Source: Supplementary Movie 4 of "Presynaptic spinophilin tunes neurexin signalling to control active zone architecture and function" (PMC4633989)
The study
The authors remove or alter the scaffold protein spinophilin (Spn) in Drosophila and study the structure of, and transmitter release at, larval neuromuscular junctions (NMJs), where motor neurons contact muscle.

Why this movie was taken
It is an example recording of release evoked by nerve stimulation in Spn mutants (null allele over a deficiency); other movies show controls and activity without stimulation. The muscle side expresses membrane-targeted GCaMP5, a calcium sensor that brightens when calcium rises, used to detect transmitter release at individual sites. The protocol gives 35 single action potentials at 0.2 Hz (one every 5 s). One panel. The false colours presumably run from dark (low) to yellow-white (high); no colour key is given. The yellow outline is not explained; it probably marks the analysed NMJ area. No clock, stimulus mark or scale bar is visible in the frames supplied, and the frame interval is not stated. The main text and movie captions order the movies differently, but both make this one a stimulation movie.

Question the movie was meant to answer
Where, and how often, do postsynaptic calcium signals appear when the nerve of a Spn mutant is stimulated?

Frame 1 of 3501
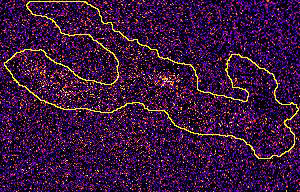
The system is a larval neuromuscular junction, where a motor axon's branched chain of boutons sits in the muscle surface; the forked outline probably follows that arbor. Each bouton holds many active zones facing clusters of glutamate receptors. An action potential opens presynaptic calcium channels, a vesicle fuses at some active zones and not others, and glutamate opens the receptors opposite. These pass calcium, so GCaMP5 on the muscle membrane should brighten briefly beside each site that released. The sensor therefore reports transmitter received by the muscle, not calcium inside the nerve terminal. The null mutant lacks the scaffold spinophilin throughout; the protein normally sits at the active zones but also on the muscle side of this synapse (PMC10588984). Single action potentials 5 s apart will test which sites answer and how often, with time for calcium to clear between trials.

The junction now looks close to rest: most of the arbor is barely distinguishable from the surrounding muscle, with no arbor-wide rise as an evoked volley might give. One small patch in the middle of the arbor is brighter, and the boutons of one branch are diffusely raised. The patch could be a spontaneous single-vesicle event or the remnant of an earlier one, while the diffuse signal may be resting sensor fluorescence concentrated around boutons. One noisy frame cannot separate these, because only a rise and decay would identify release.

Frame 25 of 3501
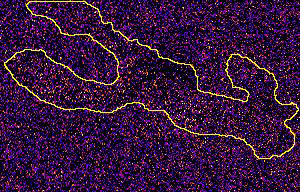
One spot on the muscle answered a packet of glutamate during this interval, then recovered. A compact GCaMP5 flash appeared at one edge of the arbor, where the earlier frames showed no focal signal. It was weaker four frames later and is nearly gone now. This fits one or a few vesicles fusing at a single active zone: the receptors opposite briefly admit calcium, which then spreads, is buffered and pumped away while the sensor lets it go. If the 35 stimuli span the whole movie, frames are about 50 ms apart, so most of the decay took a few tenths of a second.

The rest of the arbor stayed quiet, so the release was probably spontaneous, though without a stimulus mark a weak evoked response remains possible. The patch in the middle of the arbor disappeared within four frames, supporting a fading release event there. The branch with diffuse signal is dimmer but still faintly raised, consistent with resting sensor fluorescence plus some fluctuation.

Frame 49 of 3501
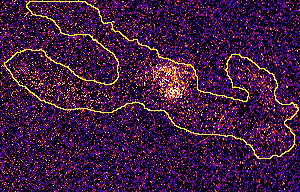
The motor neuron has probably fired its first stimulated action potential, and glutamate release was shared unequally along the arbor. Between frames 37 and 41, GCaMP5 rose in several separated boutons, too synchronously for independent spontaneous fusions. The central region responded most, with a broad area and a compact, saturated focus beside it, so probably more than one active zone released there. The lower left branch and right-hand boutons responded weakly, and the upper left branch hardly at all, as expected if each active zone releases by chance; local sensor level or focus could also contribute.

By frame 49, about 0.4 s later on the estimated timing, the muscle has cleared most of the weaker signals, while the larger central calcium load persists. A lone flash in the right-hand hook at frame 37 was probably a spontaneous fusion shortly before the volley.

The central region was darker than surrounding muscle beforehand, suggesting baseline subtraction, so the earlier "resting fluorescence" reading is doubtful.

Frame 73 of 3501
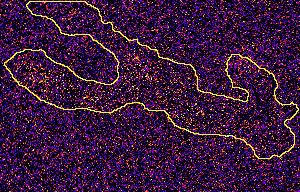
The muscle cleared the calcium left by the probable volley, while the terminal released at least two more small packets of glutamate. By frame 53 the compact central focus had faded, but a new one had appeared at the left edge of the same region. Clearance alone should dim a signal where it stands, so a separate active zone probably released there. A weak remnant stayed on that side at frame 61 and was almost gone by 65. This amends my earlier note: late fusions, not just a larger evoked load, may have prolonged the central signal.

At frame 65 the tip of the right-hand hook flashed alone and was nearly dark eight frames later, about 0.4 s on the estimated timing. With the next stimulus expected near frame 140, both events were probably spontaneous, although delayed release after the volley is possible for the central one. The junction is now close to rest, with only a faint, ambiguous rise in the lower left branch.

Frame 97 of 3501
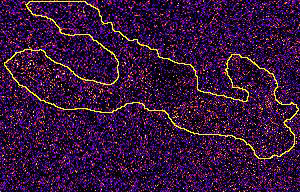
The terminal is still releasing glutamate between stimuli, at one place and then another. By frame 77 a strong, compact GCaMP5 flash had appeared in the lower left branch. By frame 85 it had faded to a remnant, and a second site had flashed at the base of the right-hand hook, far along the arbor. The two onsets were staggered and the boutons between them did not respond, so independent spontaneous fusions fit better than one action potential, which would reach all branches within milliseconds. The muscle has since cleared both: each was weak at frame 89 and is almost gone now, within about 1 s on the estimated timing. Such events must be separated from stimulus-locked ones when evoked release is counted.

Part of the central region is again darker than its surroundings. If the subtracted baseline was averaged over the movie, frequent activity there could have raised it, leaving the resting muscle below zero; that is a guess.

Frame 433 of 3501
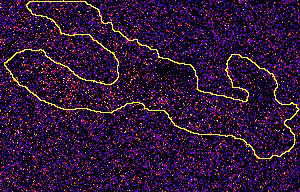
The motor neuron has probably fired three more stimulated action potentials. GCaMP5 was raised together along the arbor at frames 139, 241 and 343, about one, two and three 100-frame periods after the first volley, supporting the estimated 5 s spacing. The right-hand hook answered all three. The central region's share varied: several modest foci at 139, then a strong response concentrated toward the hook at 241 and 343, as expected if release is drawn afresh at each stimulus. The muscle cleared most of each load within about a second. Between volleys single sites released alone, including the stretch joining centre and hook at 109, the lower part of the centre at 175 and the inner lower left branch at 229, probably as spontaneous fusions.

By frame 361 most of the third of these loads had gone. A compact flash then lit the central region's upper edge at 367, about 1.4 s after the volley, sank close to rest by 379 and returned in the same place, more weakly, at 385. The dip between them shows two separate releases, probably from one active zone or close neighbours, either spontaneous or delayed. The signal was gone by 397, and the centre again lies below its surroundings, ready for the stimulus expected near 440.

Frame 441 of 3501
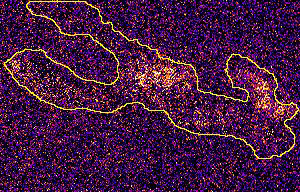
The motor neuron has fired again on schedule, and active zones spread along the arbor released glutamate together. The junction was at rest at frame 433; by 439 GCaMP5 had risen in the central region, the shaft of the right-hand hook and, weakly, the stretch joining them. The lower left branch, strongest at its tip, is raised too, while the upper left branch and the far lower right end barely respond. Onset falls four 100-frame periods after the first volley, strengthening the case that this is stimulus-locked.

The centre and hook have now answered all five volleys, although the centre's response was modest in the second. Chance alone, which I stressed earlier, is therefore probably incomplete: these boutons may have more active zones, or zones likelier to release, though sensor level or focus could bias this. The broad glow probably merges calcium from several sites, so individual active zones cannot be counted by eye. Without a control here, none of this can be attributed to losing spinophilin.

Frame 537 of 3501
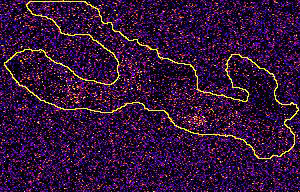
Late release and then a run of single fusions filled this interval, without recruiting the whole arbor. At frame 445, about 0.35 s after the volley began, a compact, bright focus had lit the outer lower left branch, where 439 showed none, so one or a few vesicles fused there after the first response, by delayed or coincident spontaneous release. By 457 the muscle had cleared most of the evoked calcium. The base of the hook then flashed alone at 463 and the joining stretch at 469. At 493 to 505 several neighbouring sites in the joining stretch released, while the tip of the lower left branch lit at 499, its inner part at 511 and its middle at 523. The staggered onsets fit spontaneous fusions, not an action potential.

The joining stretch flashed again at 535, almost where it had at 469, suggesting that one site or near neighbours released repeatedly. Most of these events came from regions that responded weakly to the volley, but the hook did both. Other work at this synapse finds many active zones using both modes, with the two probabilities uncorrelated between zones (PMC9846329), which fits different weighting rather than strict separation. The stimulus expected about now has not visibly arrived.

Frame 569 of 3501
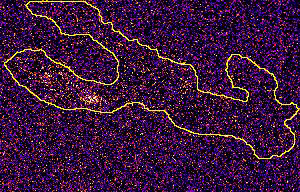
The motor neuron has probably fired again, about five 100-frame periods after the first volley. At frame 542 GCaMP5 was raised in the centre, the hook and both ends of the lower left branch. The centre and hook answered strongly again, supporting a standing regional bias. The lower right end, barely active in the last volley, now released clearly, so chance still shapes each trial. The upper left branch again barely responded. The muscle cleared most of this calcium by frame 553, about 0.5 s later on the estimated timing.

The lower left branch then released alone: a focus in its outer half was bright at 558, and a stronger one nearer the centre at 564, still fading now. These were probably spontaneous fusions, although delayed release is possible. The second lies almost where the volley produced a focus that had since faded, so the same active zone, or a close neighbour, may use both modes. This further weakens any strict separation between them.

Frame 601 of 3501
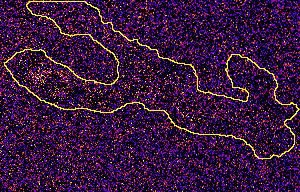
The terminal stayed between stimuli in this interval, and its active zones went on releasing glutamate singly. The muscle cleared most of the inner lower left branch's calcium by frame 574, only about 0.25 s later on the estimated timing. At 585 a soft GCaMP5 patch stood where the central region narrows toward the hook, and it was barely detectable by 590. Its onset was not seen, so it was probably caught during decay, with calcium already spreading from the release site; a site out of focus could look similar.

The junction was close to rest at 596. By 601 the outer half of the lower left branch had flashed alone, near the patch fading there at 569. Because the signal had nearly disappeared in between, this is renewed release rather than slow clearance, from the same active zone or a neighbour. With the next volley expected near frame 640, both events were probably spontaneous. This branch is again a frequent source of such release, despite its usually modest evoked response.

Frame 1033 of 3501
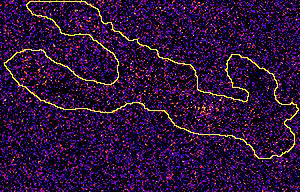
The motor neuron has probably fired four more times on schedule, with volleys at frames 643, 739, 841 and 943. The centre and hook answered each, while the lower left branch was almost silent at 643 and released along much of its length at 739, so chance still shapes each trial. At 847, about 0.4 s after the third of these volleys began, compact saturated foci stood in the lower left branch and at the base of the hook, brighter than either place had been at 841. The branch's middle then released again at 865, 889 and 913, from the same or neighbouring active zones; the earliest of these events could be delayed release, the others are probably spontaneous.

The volley at 943 was strongest in the centre's right-hand end and in the hook, repeating the regional bias. The hook released again at 955, and a focus stood in the joining stretch at 961, with most evoked calcium cleared. The lower left branch flashed alone at 973, leaving a remnant at 985. The junction was near rest from 997 to 1021, and a weak focus in the joining stretch at 1033 is probably spontaneous.

The branch's middle stayed darker than its surroundings after its run of releases, so my whole-movie baseline guess is too simple; a shorter reference containing recent events fits better.

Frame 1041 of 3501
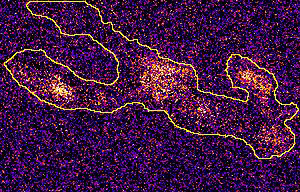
The motor neuron has probably fired again, ten 100-frame periods after the first volley, and active zones in most of the arbor released glutamate together. The junction was near rest at frame 1033; by 1037 GCaMP5 was high across the centre and in the hook, the regions that have dominated earlier volleys. The centre's glow is broad from the start, so several active zones probably contributed, although signal from out-of-focus sites would also look diffuse.

By 1041 the lower right end is moderately raised, while the upper left branch again barely responds. The lower left branch, usually modest in volleys, now holds a compact, very bright focus, probably one or a few active zones that happened to release this time; a spontaneous fusion close to the stimulus is also possible. The joining stretch's weak signal overlaps its focus at 1033, so only part of it may be evoked.

The lower left focus and part of the hook's response fill patches that were dark beforehand, supporting a reference raised by release at these active places.

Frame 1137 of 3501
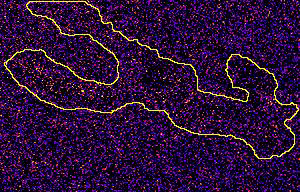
With the volley over, the terminal returned to releasing glutamate one site at a time. By frame 1051, about 0.65 s after onset on the estimated timing, a compact, saturated focus had lit the left edge of the centre and a smaller one the joining stretch. By 1057 the muscle had cleared the evoked calcium from the hook and lower left branch, leaving the central focus, too tight to be simple residue. A focus appeared at the same place after the first volley, so this edge probably holds an active zone, or close neighbours, prone to late or spontaneous release.

At 1075 the joining stretch flashed near the hook, and at 1087 the inner end of the lower left branch did. An equally strong flash at 1099 lay farther out along that branch and was still fading at 1105, so a neighbouring active zone had released rather than one signal lingering. The hook released weakly at its tip at 1093 and at its base at 1129. These were probably spontaneous fusions, and brief ones may have been missed between samples.

By 1137 the junction is near rest, just before the next expected stimulus. The centre and hook are again darkest, consistent with recent responses raising their reference.

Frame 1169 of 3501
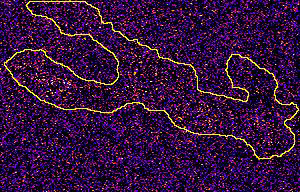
The motor neuron has probably fired again, eleven 100-frame periods after the first volley. The junction was at rest at frame 1137; by 1142 GCaMP5 was very bright in the centre's right-hand part and strong along the hook's shaft, repeating the regional bias. The lower left tip, joining stretch and lower right end also released clearly, while the upper left branch barely answered again.

By 1148, as the muscle was already clearing those signals, a compact, saturated focus had lit the middle of the lower left branch, a patch still dark at 1142. One or a few vesicles therefore fused there up to 0.3 s after the volley on the estimated timing. Delayed release is possible, but this branch often releases between stimuli, so coincidence is hard to exclude.

The muscle cleared most evoked calcium by 1158 and nearly all by 1164. Faint scatter in the same branch at 1169 may be weak new release or noise.

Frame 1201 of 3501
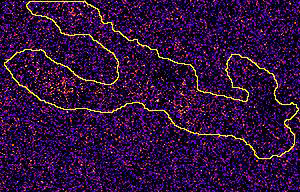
The terminal kept releasing glutamate one site at a time while the axon was probably silent, the next volley being due near frame 1240. A patch near the tip of the hook was lit at 1185 and almost gone by 1190, so this release was probably caught already decaying. By 1190 two distant sites had answered instead: a compact, saturated focus in the middle of the lower left branch and a softer one where the centre narrows toward the hook. Both began within about 0.25 s on the estimated timing, but the rest of the arbor stayed dark, so coincident spontaneous fusions fit better than an action potential. The softer signal may be slightly older, spread over several sites, or out of focus.

By 1201 the muscle has cleared both to faint remnants. At 1196 the upper left branch also showed a weak patch. If real, its poor evoked responses do not reflect a complete lack of functional release sites or sensor.

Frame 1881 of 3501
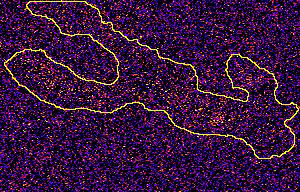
The motor neuron has probably fired seven more times on schedule, with volleys at frames 1243, 1339, 1441, 1543, 1639, 1741 and 1843. The centre and hook answered every one and the upper left branch hardly any, so the arbor-wide bias has persisted with no obvious rundown, as expected if 5 s lets terminals recover. The mix still changed from trial to trial: the middle of the lower left branch released strongly at 1543, and the centre was weak at 1639 while the hook was strong. Within the centre, the strongest focus at 1843 lay toward the left, whereas the right was brightest at 943 and 1141, so different active zones probably contribute between trials.

Lone foci lit beside the branch fork at 1783, the joining stretch at 1795 and the hook's shaft at 1831, probably spontaneous fusions. The 1843 volley's hook response peaked almost where that last focus stood, so the same active zone or a close neighbour probably released again soon afterwards.

The muscle cleared most evoked calcium by 1855. The tip of the hook and the joining stretch then released at 1873, and the soft patch in the joining stretch at 1881 is what remains of that later release.

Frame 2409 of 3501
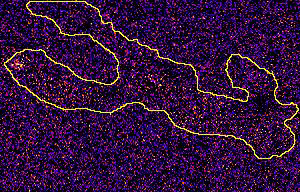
The motor neuron has probably fired five more times on schedule, with volleys at frames 1939, 2041, 2143, 2239 and 2341. The centre and hook answered all five, and the upper left branch hardly any. The other regions varied: the lower right end gave its strongest response so far at 1939, the inner lower left branch released clearly at 2041, and at 2143 the hook outweighed a modest centre. At 2341 the centre's right-hand part responded more than in any volley since the first. The regional bias has thus held for about two-thirds of the protocol without obvious rundown, while the active zones contributing still seem to vary. The muscle cleared most of the last load by about 2360.

Before that volley, the inner lower left branch released alone at 2311. The signal had nearly gone by 2323, and a second flash lit just beside it at 2329, still fading at 2335, so neighbouring active zones, or less likely the same one, fused vesicles in turn. The branch's tip was releasing by 2401 and had not dimmed by 2407, so it may have released twice, probably spontaneously.

By 2409 the hook is darkest where it responded at 2341, supporting a reference that includes recent release rather than a true fall in resting calcium.

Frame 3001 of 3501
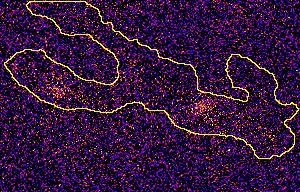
The motor neuron has probably fired six more times on schedule, with volleys at frames 2443, 2539, 2641, 2743, 2839 and 2941, the last being the thirtieth of the 35 stimuli. The centre and hook answered all six, but the centre's response ranged from small at 2743 to large at 2839. At 2941 GCaMP5 rose in the centre's right-hand part, the hook, the joining stretch and a compact focus in the lower right end. The regional bias thus persists late in the protocol.

Soon after the 2839 volley the lower left branch released at a series of sites, at its inner end at 2845, its middle at 2857 and its outer half at 2863, and the outer half flashed again at 2899. This branch barely answered the 2941 volley and its outer half looked dark. That silence was probably a chance failure, although the recent releases could have raised the reference and hidden a weak response. A focus in its middle at 3001 shows working release sites and sensor there.

By 2953 the muscle had cleared most evoked calcium, but a saturated focus stood in the centre's left part, where similar foci followed the first volley and the one at 1039; this is later release, delayed or spontaneous. The focus at 3001 where the centre narrows toward the hook was probably spontaneous, like the lower left one, because the rest of the arbor stayed quiet.

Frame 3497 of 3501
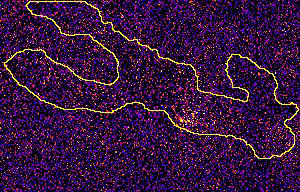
The motor neuron has probably fired its last five stimuli, with volleys at frames 3043, 3139, 3241, 3343 and 3439; the final one falls 34 periods of 100 frames after the first and completes 35, which fits the protocol and the timing estimate. The centre and hook answered each, but the centre was weak at 3241 and 3343 and partly recovered at 3439. At 3439 GCaMP5 was high across the centre and along the hook, with a saturated focus at the hook's base. The lower left branch and joining stretch released more weakly, and the upper left branch barely did. The regional bias thus persists to the end. Weak trials came mixed with stronger ones, so they do not show steady exhaustion of the terminal. Lacking a control here, this movie cannot assign either feature to spinophilin loss.

The muscle had cleared most of this calcium by about 0.6 s after onset. Lone foci then appeared in the lower right end at 3475, faintly, and in the joining stretch at 3487, probably spontaneous fusions. By 3499 a second compact focus has lit beside the last one, which is still fading in its own place, so a neighbouring active zone probably released.

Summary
At this larval NMJ, an action potential makes some of the motor axon's active zones release glutamate. Muscle receptors opposite them admit calcium, and membrane GCaMP5 brightens there until the muscle clears it. If 35 stimuli span the movie, frames are about 50 ms apart and it lasts about 175 s; the authors' 98 s recordings hold 1,901 frames, which agrees (about 52 ms). All 35 volleys are visible, one every 100 frames, from between frames 37 and 41 (about 2 s) to 3439 (about 172 s). On average the signal halved in about 0.35 s and fell to a fifth within about 0.9 s. Between volleys, sites released singly, for example the middle of the lower left branch at 865 (43 s) and the joining stretch at 3499 (175 s). Centre responses in the last 11 trials averaged about 20% below trials 2–12, and the hook's about 8% below. Lone events also became about 30% dimmer, so fading sensor, focus or display scaling could explain the decline without fewer vesicles being released.

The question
The movie answers this for regions, not for single active zones. The right-hand part of the centre and the hook responded in all 35 trials, the joining stretch and lower right end in about 31, and the lower left branch detectably in about two-thirds. The upper left branch essentially never did. The mix varied: the lower right end was weak at 439 but strong at 1939, and the centre was weak at 1639 and 3241 but very strong at 43 and 2341. Individual active zones cannot be counted because their signals merge. Without stimulus marks, evoked release is inferred from synchrony and spacing. A control recording also shows regularly spaced volleys favouring some boutons, but one junction per genotype and unknown display scaling cannot show what spinophilin loss does. Spinophilin is normally also present on the muscle side (PMC10588984), so the mutant's signal size need not reflect the terminal alone.

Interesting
First, evoked release is unequal along the arbor. The centre and hook may have more active zones, or likelier ones; in other work type Is synapses release about 2.5 times as readily as type Ib (PMC8752601), so mixed inputs are possible. The bias is clear, its cause uncertain. Staining the same NMJ for Bruchpilot, Dlg and glutamate receptors would help, with refocusing to exclude depth.

Second, evoked and lone release are weighted differently. The lower left branch supplied about 15% of the evoked signal but about a third of clear lone events; the lower right end supplied about 9% and almost none. The authors' unstimulated recording of this same arbor shows a similar lone-event pattern, so stimulation did not create it. The modes are not separated, since both occurred at the same places, as at 541 and 565. This fits work finding the two probabilities uncorrelated between active zones (PMC9846329). My confidence is moderate to good. Super-localising events would test it per site.

Third, compact foci lit one spot in the left centre about 0.7–0.9 s after the volley began in three trials (55, 1051, 2953). They could be delayed release from one active zone, or coincidence, because that spot also fired at other times and lone events over the whole arbor were no more frequent 0.65–1 s after volleys than later. Faster late foci, as at 445 and 847, are better candidates but overlap the evoked glow. My confidence is low. Event rates aligned to recorded stimuli, compared with controls and with EGTA-AM loading, could distinguish them.

